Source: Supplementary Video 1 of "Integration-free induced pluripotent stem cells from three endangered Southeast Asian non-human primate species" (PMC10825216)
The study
The authors reprogram skin fibroblasts from endangered Southeast Asian primates towards induced pluripotent stem cells (iPSCs) and test the pluripotency and differentiation capacity of the resulting lines.

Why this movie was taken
It belongs to the test of directed differentiation towards heart muscle. The cells derive from iPSCs of a 21-year-old female Celebes Crested Macaque (Macaca nigra), made with Sendai virus carrying human KLF4, OCT3/4, SOX2 and c-MYC. They were plated on Matrigel, given Activin A, BMP4 and bFGF for 3 days, then the Wnt inhibitor IWP-2 for 4 days, then kept in medium with insulin-containing B27. The text cites the movie when describing day 13 of differentiation, but the exact day filmed is not stated. Single panel, transmitted light; no fluorescent marker is described and the colours carry no label information. No clock or scale bar is visible in the frames supplied; frame interval and magnification are not given.

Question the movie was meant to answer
Do the cells in this culture show any activity of their own without stimulation, and if so, where and with what timing?

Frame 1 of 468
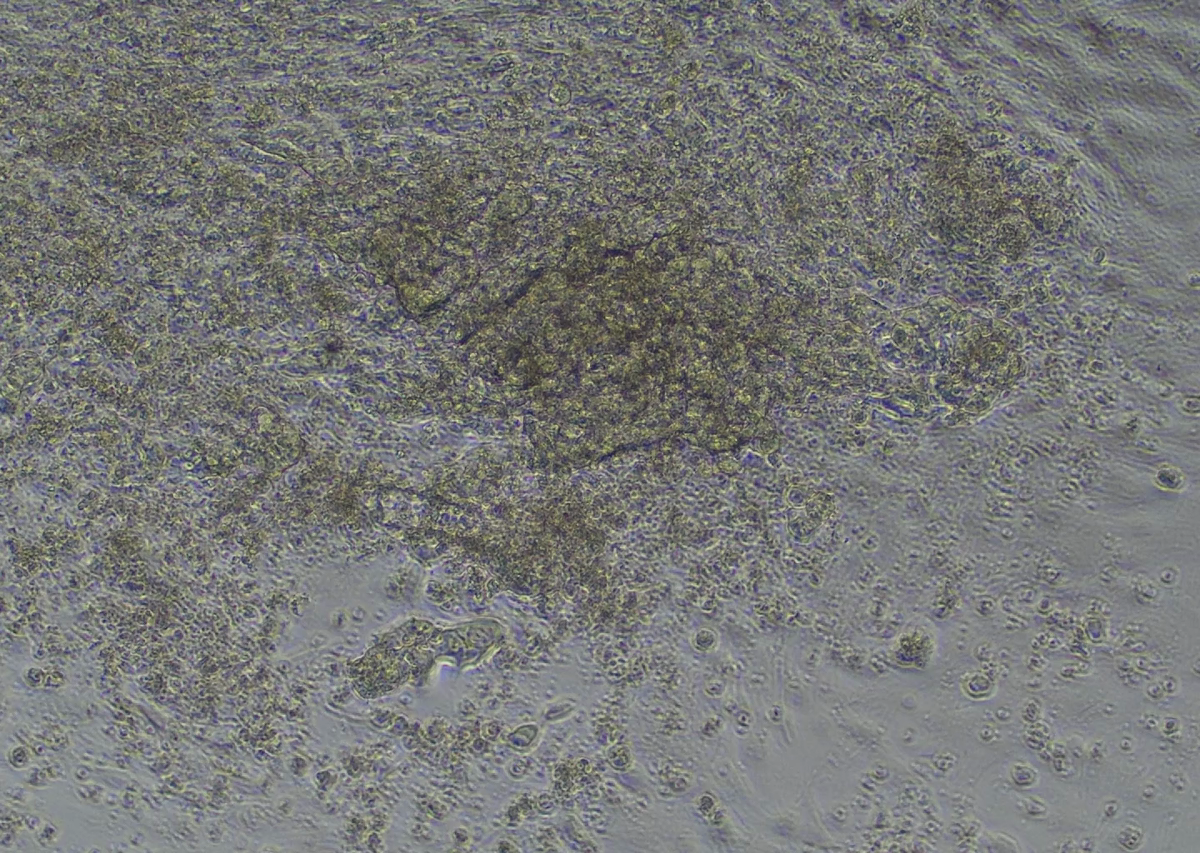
This culture is a macaque iPSC population pushed toward heart muscle, and it has sorted itself into a thick, dense aggregate embedded in a thinner cell sheet. Activin A, BMP4 and bFGF drive pluripotent cells toward mesoderm, and blocking Wnt secretion with IWP-2 then favours cardiac fate. In other iPSC systems the resulting cardiomyocytes are immature and fire without a pacemaker: membrane currents and calcium cycling depolarise them spontaneously, calcium entry triggers release from internal stores, and sarcomeres shorten. Gap junctions can pass the excitation on, so that a whole patch contracts together and drags its passive neighbours.

Here the central aggregate is many cells deep, since it blocks much of the transmitted light, and sharp folds or edges bound it above and below. Elongated, aligned cells run through the sheet beyond it, perhaps stromal or fibroblast-like, though shape alone cannot identify them. Toward the sparse margin, rounded cells and clumps lie over nearly bare substrate, probably including cells that died or detached during differentiation.

A single frame cannot show contraction, nor prove that the aggregate is cardiac. The test is whether any region shortens and relaxes repeatedly, whether its parts move together, and whether loose cells outside it stay still.

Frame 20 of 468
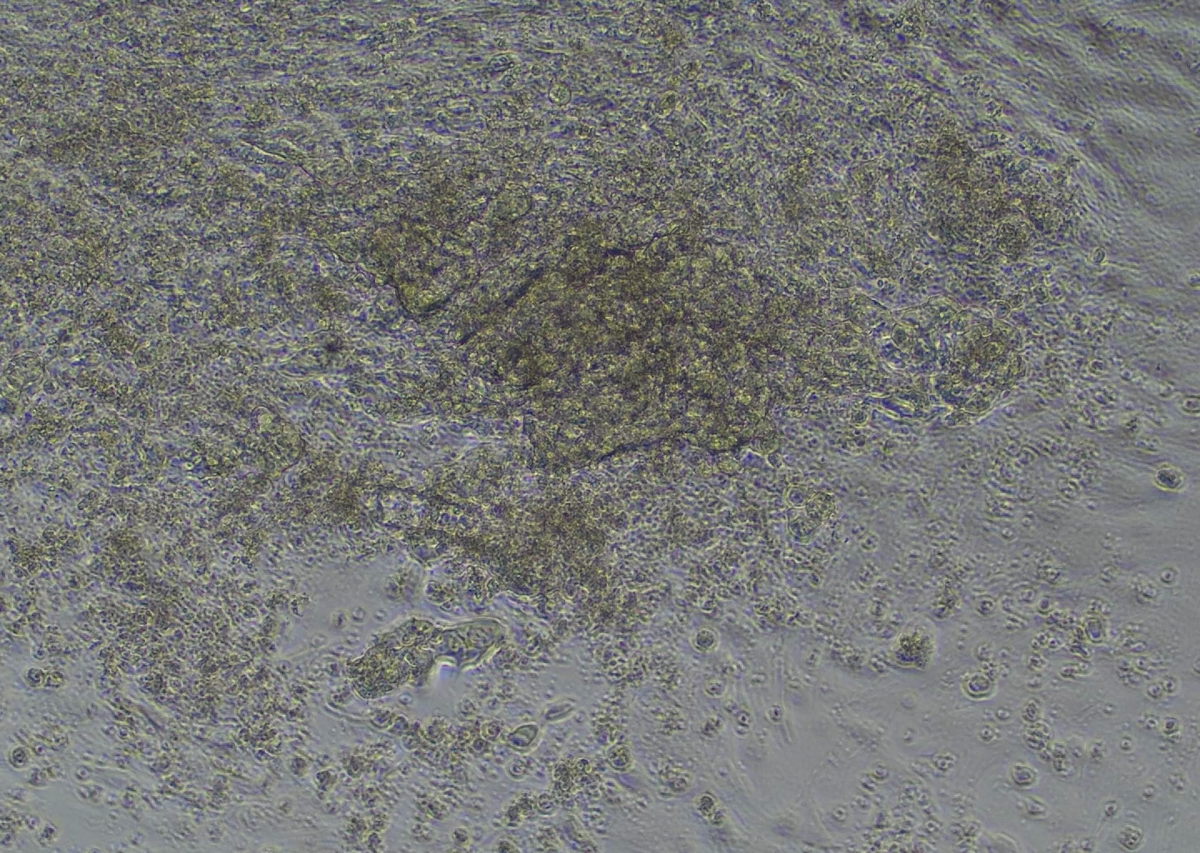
The culture shows no resolvable contraction over this interval. The thick central aggregate, the folds bounding it and the smaller clumps toward the sparse margin keep their shape and spacing, and the loose rounded cells also stay in place. Any differences are no larger than the flicker between neighbouring frames.

This stillness does not argue against cardiac fate. In other iPSC-derived cardiomyocyte cultures, a brief shortening is followed by a longer rest, during which calcium is pumped back into stores or out of the cell and the membrane drifts slowly toward the next firing threshold. If this movie runs at ordinary video speed, which is not stated, 19 frames would cover less than a second and could fall within such a pause. Equally, the tissue here may be non-contractile, or may shorten too weakly to show at this magnification. This interval gives a resting position against which a later beat can be judged.

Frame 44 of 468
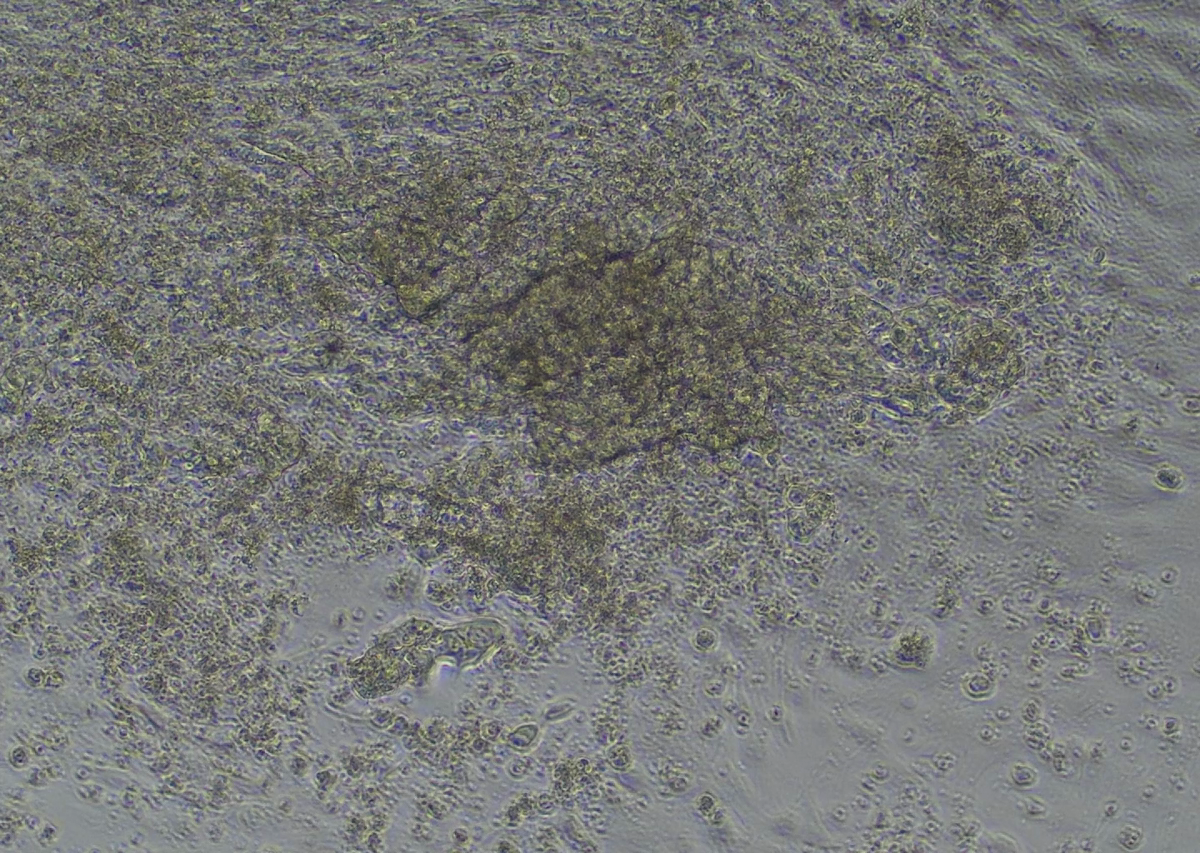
The central aggregate now moves on its own, abruptly: it keeps its resting shape through frame 40, then by frame 44 its interior has darkened and its fine texture has smeared, while the folds along its upper border are redrawn. The loose cells on the sparse substrate stay sharp and in place, so a stage or focus shift is unlikely and the force probably arises in the tissue.

This fits the start of a contraction. Cells that shorten in the plane of the sheet bulge vertically, so a thicker, partly defocused mass would transmit less light. The change also reaches the adjoining lobe beside the aggregate, whose edge fold softens, either because it contracts too or because it is pulled.

If these are cardiomyocytes, calcium release probably activated the sarcomeres of many coupled cells almost together, making the earlier stillness a rest phase. Relaxation and repetition, needed to call this a beat, have yet to be seen.

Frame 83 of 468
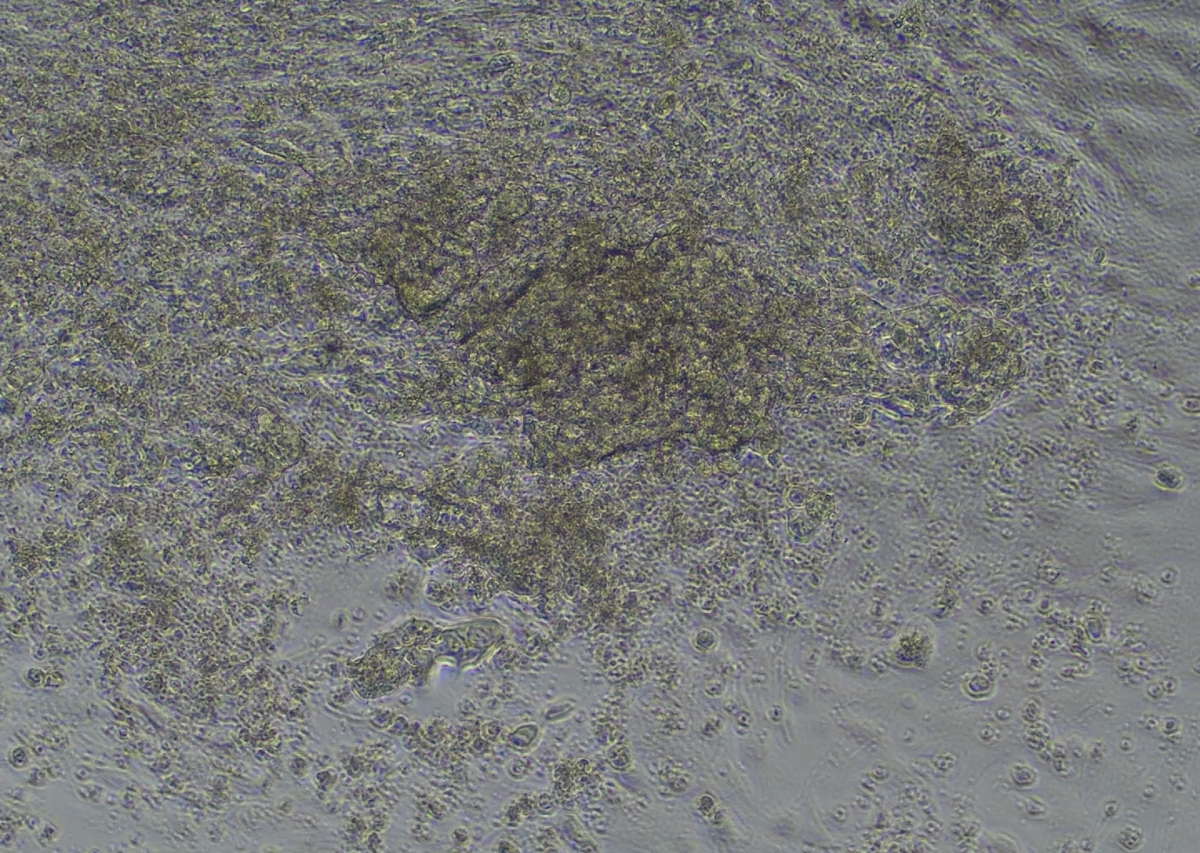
The aggregate relaxes, completing one contraction cycle. It reaches full shortening within two or three frames of onset and then holds it, dark and compact, sagging only slightly until about frame 53. It lets go over the next four or five frames: the folds along its upper border and beside the adjoining lobe are nearly back by 57, and only a small residual creep remains before it rests through frame 83. The loose cells on the sparse substrate stay put.

The contraction therefore lasts about 13 frames, most of it held shortening and not slow release. That profile fits heart muscle: calcium release is abrupt, calcium entry during an action potential plateau can keep cross-bridges cycling, and relaxation begins once SERCA pumps calcium back into stores and the sodium-calcium exchanger expels it. Release is still slower than onset. Stretched matrix and neighbouring cells probably then pull the tissue back.

The return to the same shape argues against a lasting collapse or detachment. With only one cycle seen, rhythm remains untested; the stillness afterwards is probably another rest phase.

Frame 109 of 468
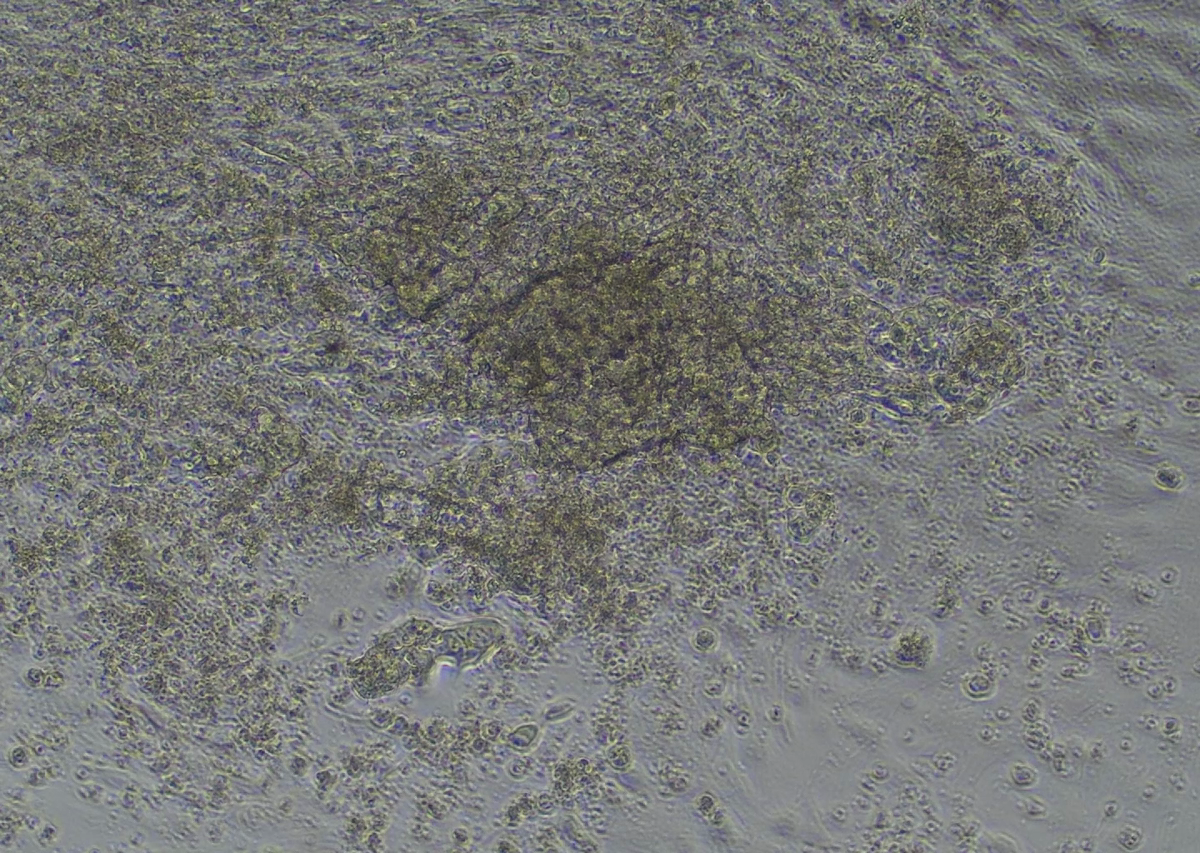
The aggregate contracts a second time, so it now shows repeated activity of its own. It rests through frame 103, begins to shorten at 104, and by 105 its interior has darkened and blurred and the folds along its upper border have drawn into a smoother arc; it is still shortened at frame 109. The adjoining lobe's fold softens again, while loose cells on the sparse substrate stay put.

The two onsets lie about 60 frames apart, with the tissue at rest for roughly three quarters of that time. The same region deforms in the same way and about as far, which suggests that one coupled group of cells is being re-excited. In other iPSC-derived cardiomyocytes, weak inward-rectifier potassium current leaves the resting membrane unstable (PMC7789971), and HCN current plus spontaneous calcium release carry it back to threshold; something similar probably sets this pause. Two beats give one interval, so regularity needs a third. The lobe could still be either active or passively pulled.

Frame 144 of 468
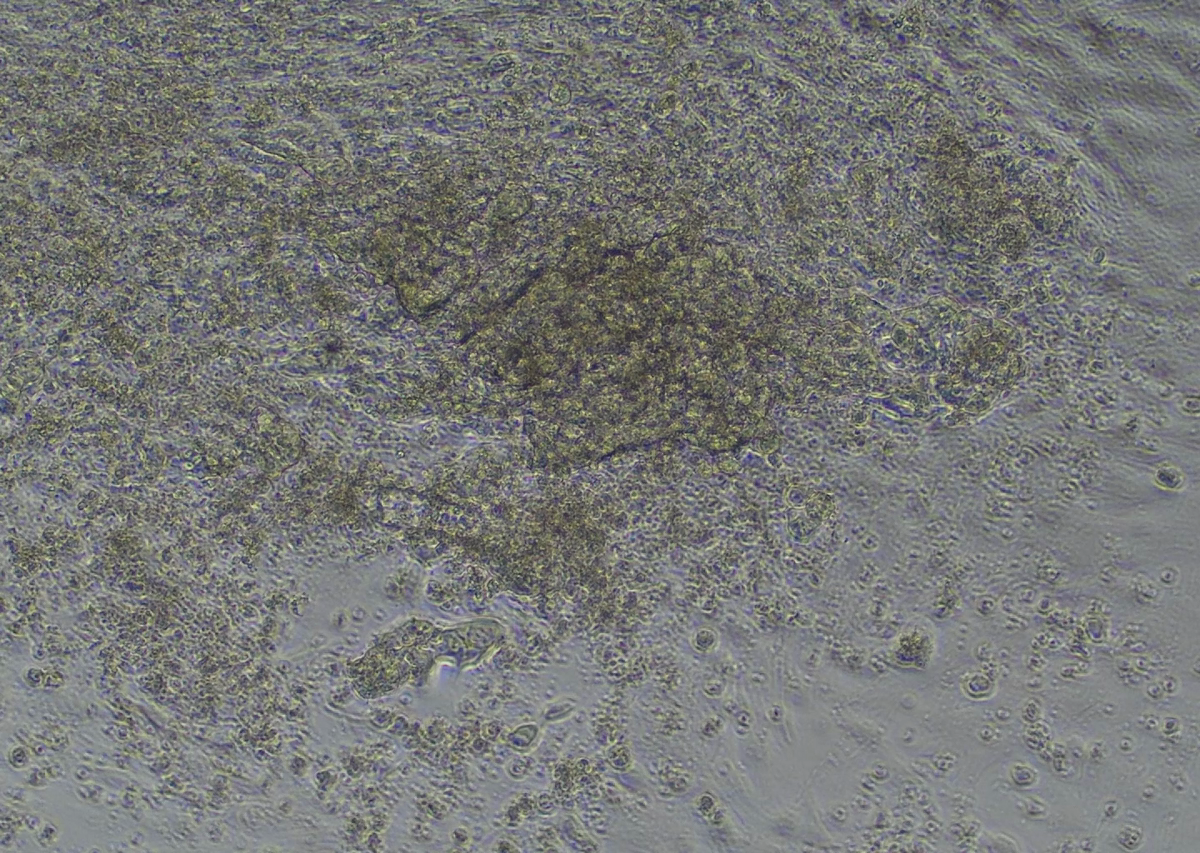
The aggregate relaxes from its second contraction and then rests, so the cycle of rapid shortening, held shortening, release and pause has now repeated. It begins to loosen at frame 114-115, its upper folds are distinct again by about 118, and it shows no resolvable movement from there to frame 144 beyond a small residual creep. Onset to near-full relaxation takes about 14 frames, against 13 in the first beat, which suggests that calcium removal and cross-bridge detachment proceed at a similar pace in both.

The aggregate and adjoining lobe recover their former outlines together, which points to elastic recoil of a tissue that stays attached, without separating active contraction from passive pulling in the lobe. In other cardiomyocytes, repolarisation restores sodium and calcium channels, after which slow depolarisation leads to the next firing; the pause here probably includes both. No extra beat interrupts it. If the first interval of about 60 frames is representative, the next onset should fall near frame 164, a direct test of regularity.

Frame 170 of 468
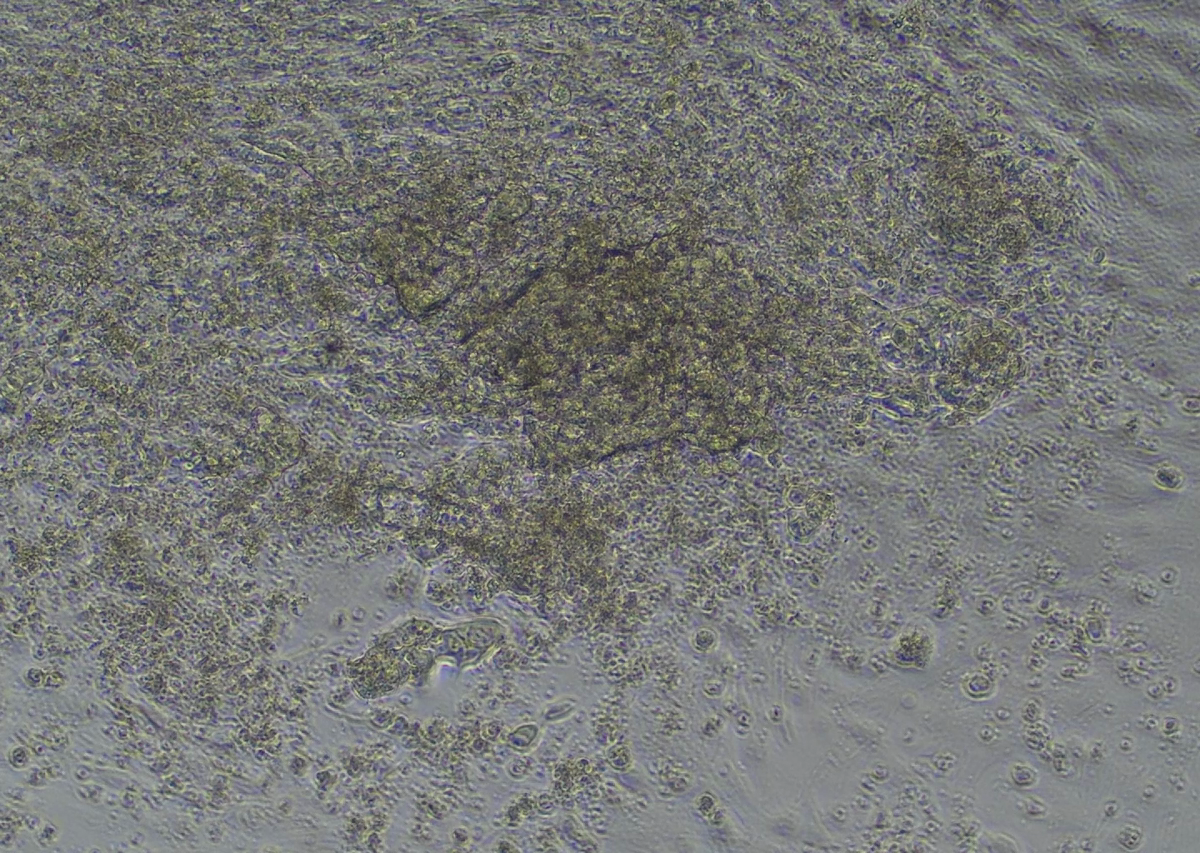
The aggregate fires a third time, earlier than the first interval predicted, so its rhythm is spontaneous but not strictly even. It rests through frame 148, begins to shorten at 149, and by 153 its interior is dark and its upper folds have drawn together. It starts to let go at about 159, is close to its resting shape by 162 and stays there through 170, with no second onset near 164. The interval is about 45 frames, against 60 for the first.

The contraction itself has not changed: it lasts about 13 frames and moves the tissue as far as the first two did. Almost all the lost time therefore comes out of the pause, which fell from about 47 frames to 31. In other young cardiomyocytes the pause is set by slow depolarisation and spontaneous calcium release, so one or both probably reached threshold sooner here, or a different pacemaking group fired first. An early beat in other heart muscle is often weaker because channels and stores have recovered less; the full excursion suggests that recovery was already adequate.

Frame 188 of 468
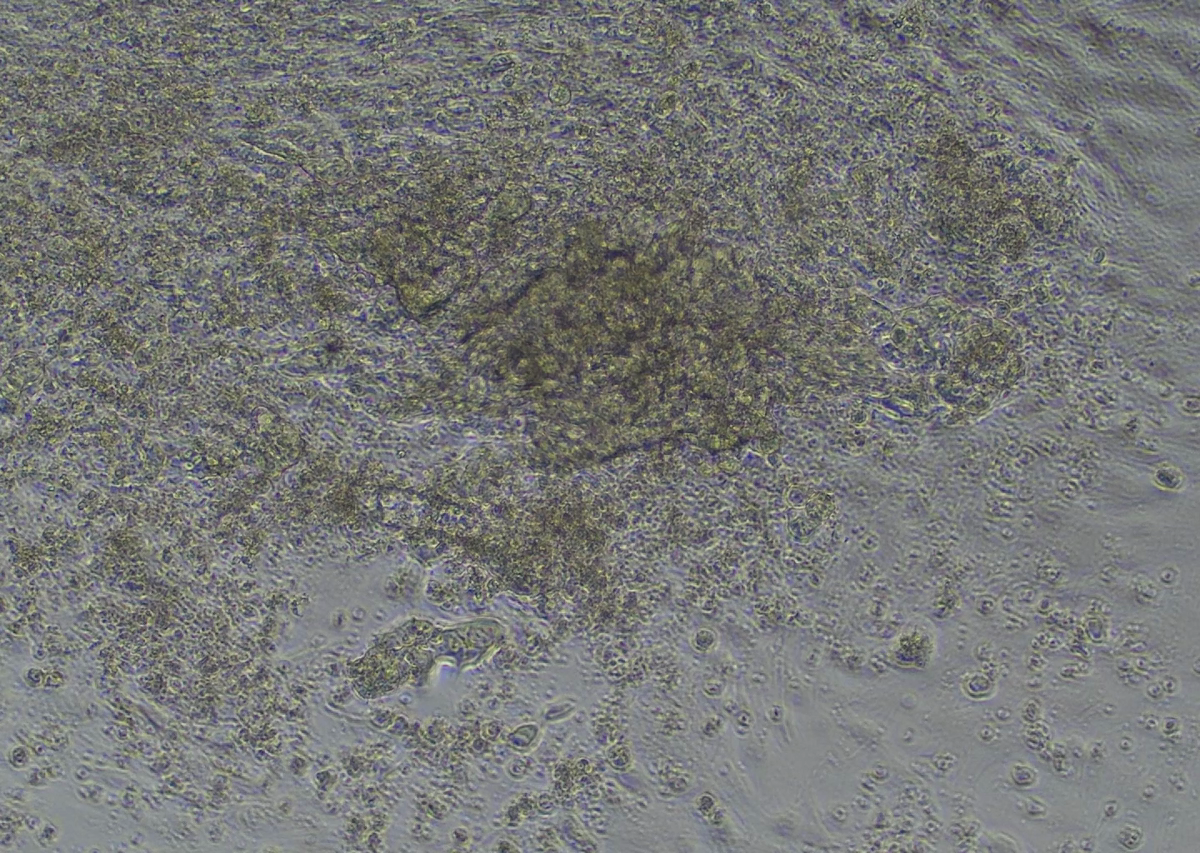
The aggregate fires a fourth time, after a still shorter cycle. It rests through frame 187, and at frame 188 its interior darkens and its texture smears as the tissue begins to move, while the loose cells stay put. Successive onset intervals are now about 60, 45 and 39 frames, so the rhythm has quickened over these four beats.

The quickening comes from shorter pauses, about 47, 31 and 26 frames, while the contractions have kept nearly the same length. In other cardiomyocytes, faster slow depolarisation or earlier spontaneous calcium release brings threshold forward; either may apply here. Warming or medium movement on the microscope stage could also change the rate.

Frame 188 catches only the first part of the shortening. The aggregate, its borders and the adjoining lobe all begin to move within about one frame of each other, so excitation reaches the whole mass faster than this frame rate can follow. That fits a well-coupled tissue, but it leaves the starting point of the beat unknown.

